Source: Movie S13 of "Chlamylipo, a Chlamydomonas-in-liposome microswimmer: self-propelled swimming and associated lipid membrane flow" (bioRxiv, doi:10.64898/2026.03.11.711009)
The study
The authors enclose single cells of the two-flagellated green alga Chlamydomonas reinhardtii in giant lipid vesicles and film the cell, the membrane and the fluid on either side.

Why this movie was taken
It follows the membrane of one chlamylipo, using phase-separated lipid domains as markers. Phase separation was obtained by exposure to a hypertonic solution. Green is Atto 488-labelled lipid in the membrane; domains appear as dark patches in it. Red is chloroplast autofluorescence, marking the algal cell body. Left panel: raw red/green colour image. Right panel: green channel alone in grey. Fluorescence microscopy with a 40x objective; played at 1/20 speed. Domain videos were recorded at 300 fps according to the methods, but the rate is not repeated for this movie. About half of the frames are repeats. No clock or scale bar is visible. The strain is not stated for this movie (probably wild type). The bright spots outside the vesicle are not identified.

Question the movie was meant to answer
What, if anything, do the membrane domains, the liposome and the enclosed cell do over time?

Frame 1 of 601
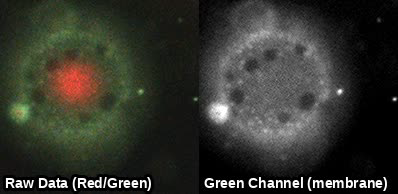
A single Chlamydomonas cell is shut inside a giant lipid vesicle whose membrane has separated into two lipid phases. The Atto 488 lipid fills the continuous phase and is depleted from at least seven rounded patches. These are probably cholesterol-rich liquid-ordered domains, as in other phase-separated vesicles where such dyes prefer the disordered phase. Their near-circular outlines suggest that both phases are fluid, with line tension minimising the boundary between them.

The domains show as discrete discs across the vesicle face, so the focus is probably on the upper or lower membrane, while the chloroplast is a blurred glow off that plane. The alga fills roughly half the vesicle's width, leaving fluid around it. Its two flagella are unlabelled and cannot be seen.

A free Chlamydomonas swims by beating these flagella about 50 times a second in a breaststroke. Inside a vesicle, that beating should shear the enclosed fluid and could drag the membrane, whose lipids can flow in the plane. The domains act as tracers for such flow: thermal motion would jostle them independently, membrane flow would carry them along coherent paths, and rigid rotation would preserve their spacing. For now they lie separated, mostly around the cell's outline; one frame cannot show whether the cell is beating or the membrane is moving.

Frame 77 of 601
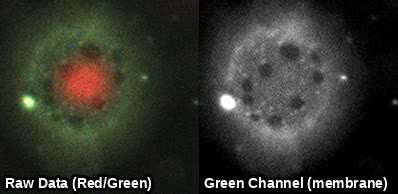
The alga is beating inside its vesicle, and the membrane is flowing in its own plane, very probably dragged by the fluid the flagella stir. The flagella are unlabelled, but the chloroplast rocks back and forth about once every 5-6 frames, roughly 14 times here, while hardly changing its mean place. Free and confined Chlamydomonas beat at about 50-60 Hz (PMC8758135) and their bodies oscillate at 44-61 Hz (PMC10972011), so each rock is probably one stroke. On that clock this stretch lasts about 0.25 s; at 300 fps it would be 0.13 s, with a beat twice the normal rate.

The domains circulate counterclockwise at first, turn clockwise as those on the flank with the large bright spot stream inward over the chloroplast, then turn counterclockwise again as far-side domains climb the rim and a large one sweeps back over the top. Each leg outlasts several strokes. Spacings change, so the membrane may shear as well as turn, although tilting of a sphere also changes projected spacing.

Thermal motion is a poor explanation: micrometre-scale domains would usually jitter independently over much shorter distances, whereas these cross much of the face together.

Bright spots beside the vesicle swing back and forth while a more distant one barely moves, so they are attached to a wobbling vesicle or carried by nearby fluid. The domains stay mostly rounded, and no fusion can be established.

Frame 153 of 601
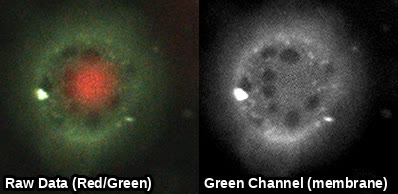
The membrane keeps flowing, but it reverses again and again: domains drift away from the flank carrying the large bright spot, fall back toward it, then move across the face again. Around the rim this is an alternation, counterclockwise, then clockwise, counterclockwise and clockwise once more. Each leg lasts about five or six of the cell's rocking strokes, so the reversal is not the swing between power and recovery strokes. It more likely follows a slower change, such as the cell turning about its axis and carrying its vortices round with it. A free cell rolls at 1-2 Hz (PMC7617974); whether this one does so is a guess.

The chloroplast still rocks at every stroke and otherwise stays nearly central.

Two neighbouring domains near the large bright spot travel as a pair at nearly constant spacing, while others shift by different amounts and directions, so the membrane shears as well as turning with the vesicle. Late on, a smaller bright spot outside slides around the opposite rim in the same direction as a nearby domain. It is either attached to the membrane or carried by outside fluid that the membrane drags.

The paired domains remain separate, and no fusion is evident.

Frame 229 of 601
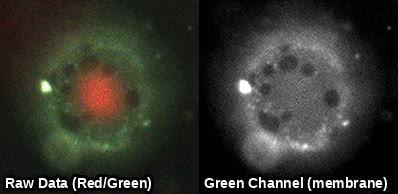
The flagella are probably pushing on the membrane itself. On the flank opposite the large bright spot, the rim is drawn into a blunt point that relaxes and returns about every six frames, three or four times in a row, at the chloroplast's rocking rhythm. That is what flagellar tips striking the wall once per stroke would do, although the flagella are not seen.

The circulation runs counterclockwise, then turns clockwise. A large domain moves from over the cell toward the opposite rim, while the group above the bright spot mostly keeps its spacing. Late in the interval the far flank moves against the near and lower flanks, so the membrane is shearing.

A rounded, Atto 488-labelled protrusion or attached small vesicle sharpens beside the main membrane, slides around the rim toward the flank with the large bright spot, then nearly stops. A diffuse glow already lay beneath the vesicle, so it probably came into focus rather than just forming. Unlike the rim points, it does not pulse with the stroke. Hypertonic water loss would leave spare membrane for such a bulge, but an adhering vesicle would look similar.

Dark domains beside it shift the same way and crowd into an irregular patch next to a smaller one; two may have touched or merged, but foreshortening near the rim prevents a firm call. The chloroplast stays nearly central.

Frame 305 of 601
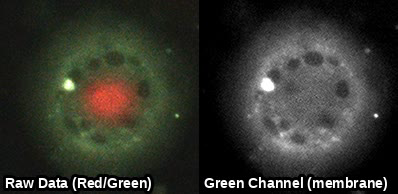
The membrane circulation goes through another full alternation, and this time domains on several sides share the turn. At first the domains along the lower rim and on the flank away from the large bright spot run counterclockwise, while those above the cell barely move, so the membrane is shearing. Then the circulation turns clockwise: the upper row shifts across with the large bright spot at nearly constant spacing, while the far-flank and lower domains run back. Each leg spans about six or seven of the cell's rocking strokes, as before. The alternation is therefore regular, and a slow turning of the flagellar plane remains the likeliest cause. The chloroplast keeps rocking, so the beat has not stopped.

The smaller bright spot goes out and back with its neighbouring domain, favouring membrane attachment. The rounded bulge slides along the rim with the first flow, then disappears; defocus, retraction and detachment all remain possible. The chloroplast stays central but ends wider than tall, perhaps because the cell has tilted, though domains passing over its edge also alter its outline. The large lower patch and its small neighbour stay separate, so I see no clear fusion.

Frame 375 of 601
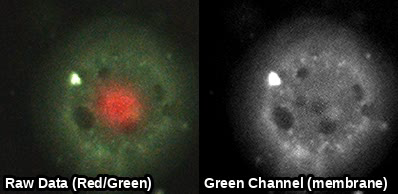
The membrane again circulates back and forth over the stirred interior. A far-flank domain first slides inward over the chloroplast, then runs back to the rim. During this return, a bottom domain and a bright spot beside it travel counterclockwise together, so that spot is probably attached to the membrane. The upper row moves less, mainly with the vesicle's own drift, so the membrane is still shearing. Early on, the upper far-flank rim brightens or bulges every six frames or so, in time with the cell's rocking, as if each stroke pressed on it.

On the lower flank nearest the large bright spot, an elongated patch leaves the rim and opens into a broad, rounded domain, about twice the area of the largest domain at the start. A foreshortened disc rotating to face us would open like this, but the size suggests that domains may have coalesced near the rim, unseen. Its small neighbour stays separate at first. By the end the upper row has vanished, probably carried over the rim or out of focus rather than remixed.

The chloroplast outline goes from wide to nearly round to oblique, which may mean that the cell body is turning, although overlying domains also nibble at its edge. A changing flagellar axis could redirect the flow.

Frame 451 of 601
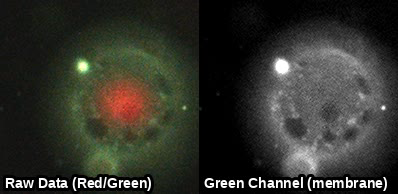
The stirred membrane keeps its domains and carries them in and out of view, again in alternating directions. Domains from the flank away from the large bright spot first swing up counterclockwise to rebuild the upper row, which supports transport or defocus, rather than remixing, for its earlier absence. The flow then turns clockwise: the broad lower domain slides inward over the chloroplast and blurs, an upper domain turns back down the far side, and lower domains run along the rim toward the near flank. Later the broad domain returns to its flank, and the patches gathered along the lower rim shift counterclockwise, leaving the upper face nearly clear. Overlapping paths make individual identities uncertain, so I see no secure fusion or splitting.

The rounded protrusion comes back beneath the vesicle and sharpens into a ring, so its earlier loss was probably defocus, not permanent retraction or detachment. A new bright speck crosses the far flank beside a domain, then separates from it and stays near the periphery. It could be attached to membrane moving at a different speed, or be entrained in outside fluid.

The cell body stays central on average but rocks at each stroke, and near the end the upper far-flank rim brightens at about the same interval, consistent with flagella beating within confinement.

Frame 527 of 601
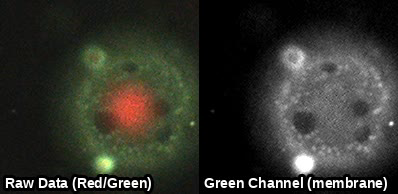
The enclosed alga is still beating, because its chloroplast keeps rocking at the same rhythm, and the membrane answers with looping, reversing flow. Far-flank domains first go on climbing counterclockwise, then descend clockwise and run back along the lower rim, then reverse and climb again. The large domain moves inward beneath the cell, crosses the chloroplast's lower edge, turns back to the flank near the large bright spot and then descends, nearly closing a loop. Its outward and return paths differ, so this is circulation, not simple wobble. A bright speck accompanies one domain down and around, favouring membrane attachment for that speck. During the descent the lower far rim sharpens into a bright arc twice, about six frames apart, as one push per stroke would do.

Upper domains reappear as small patches, again supporting transport or refocusing rather than remixing. The large domain stays round and intact; no secure fusion is visible.

The large bright spot now opens into a ring while the lower ring condenses into a compact spot, so the earlier "protrusion" ring was probably defocus of a bright attached body. Their opposite focus changes suggest vesicle tilt or membrane motion in depth. The chloroplast stays central.

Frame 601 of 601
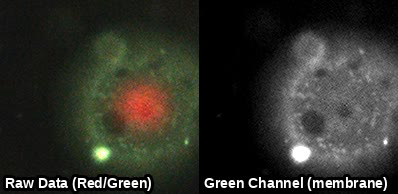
The membrane is still circulating and reversing to the end, most simply because the enclosed alga goes on stirring; its chloroplast rocks at each stroke right up to the last frames. At first the large domain moves inward across the chloroplast while upper and far-flank domains run clockwise. Then the large domain sweeps back to the near flank and the far-flank domains climb counterclockwise. Domains on opposite sides thus move in different directions, which the drift of the whole vesicle, shared by the chloroplast, cannot produce. Turning of the whole membrane could account for part of this, but the attached bright bodies do not loop with the domains, so the membrane must also slide past itself.

The large domain narrows near the rim and rounds up again as it returns inward, as a foreshortened fluid disc would. A fainter domain appears beside it and stays separate; it was probably carried into view or focus, since line tension opposes splitting.

The upper attached body sharpens, then blurs while the lower one stays compact. This weakens simple vesicle tilt and favours local motion in depth.

The whole movie holds about 112 rocking strokes and about nine reversal cycles. At a normal beat of 50-60 Hz that is about two seconds, twice what 300 fps would give. The domains are transported repeatedly in that time, but no secure fusion or remixing is seen. The flagella themselves remain unseen.

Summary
In this chlamylipo the alga's beating flagella probably stir the enclosed fluid, and viscous drag passes that motion to the membrane, where domains depleted of Atto 488 lipid act as tracers. The flagella are unseen, but the chloroplast rocks about once every 5.4 frames throughout (about 112 times), and parts of the rim bulge or brighten at the same rhythm, clearest as a point on the far flank at frames 175, 181, 187 and 193. Each rock is probably one stroke. At 300 fps with half the frames repeats, the movie would last 1 s and the beat would be about 110 Hz; at the usual 50-60 Hz (PMC8758135) it lasts about 2 s. The study's 600 fps membrane movie (S5) gives about 52 Hz, so the longer time is more likely.

At least seven domains were visible at the start. They circulate one way and then the other, reversing about every 33 frames (six strokes), with a full cycle of about 65 frames (12 strokes), repeated about nine times. Between frames 305 and 375 a broad domain opened near the lower flank while the upper row vanished; upper domains later returned. Domains also moved relative to one another, so the membrane shears as well as turning. The chloroplast stayed roughly central and changed outline, perhaps as the cell turned. The whole chlamylipo drifted across the field.

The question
The movie answers it partly. It shows clearly that the membrane flows, in a regular alternation of counterclockwise and clockwise circulation. Turning of the membrane as one shell could explain most of the projected domain motion, but about a quarter of it does not fit, and flanks sometimes move oppositely (217-237), so there is relative flow. The domains persist without secure fusion or remixing, while the cell stays near the centre.

The movie supports flagellar stirring as the drive, because body and rim move at a common stroke-like rhythm, but does not prove it: the flagella are unseen and no immobile or cell-free control is shown here. The paper's text says that flow was not observed in liposomes without cells. The reversals are far slower than the stroke, so the power and recovery strokes do not cause them. Turning of the flagellar plane could; free cells roll at 1-2 Hz (PMC7617974). Flow of the inner or outer fluid is not measured.

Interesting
1. The reversal cycle lasts about 12 strokes. A cell with two opposed flagella restores much the same flow pattern after half a turn, so one cycle may be half a roll of the cell. I am confident of the period, less so of its cause. Imaging labelled flagella together with the domains would test this.

2. The chlamylipo shifts by about 0.7 of its diameter, while specks outside do not share that motion, so stage drift is unlikely to explain it all. The rim points during frames 175-193 lie on the leading side and the cell rocks mostly near that axis, as expected if strokes help to pull the vesicle forward. The shift is clear; propulsion is a guess, and ambient flow remains possible. Free tracers outside and non-motile mutants would separate these. The large bright body meanwhile moves about 90° clockwise around the rim, so there may be slow net rotation too.

3. Domains approach closely without secure fusion, yet the broad domain has about twice the area of the largest at the start. Neighbours may have merged near the rim, around frames 209-343. Confidence is low, because foreshortening and focus alter apparent size. Fast volumetric imaging could compare domain sizes with and without beating.

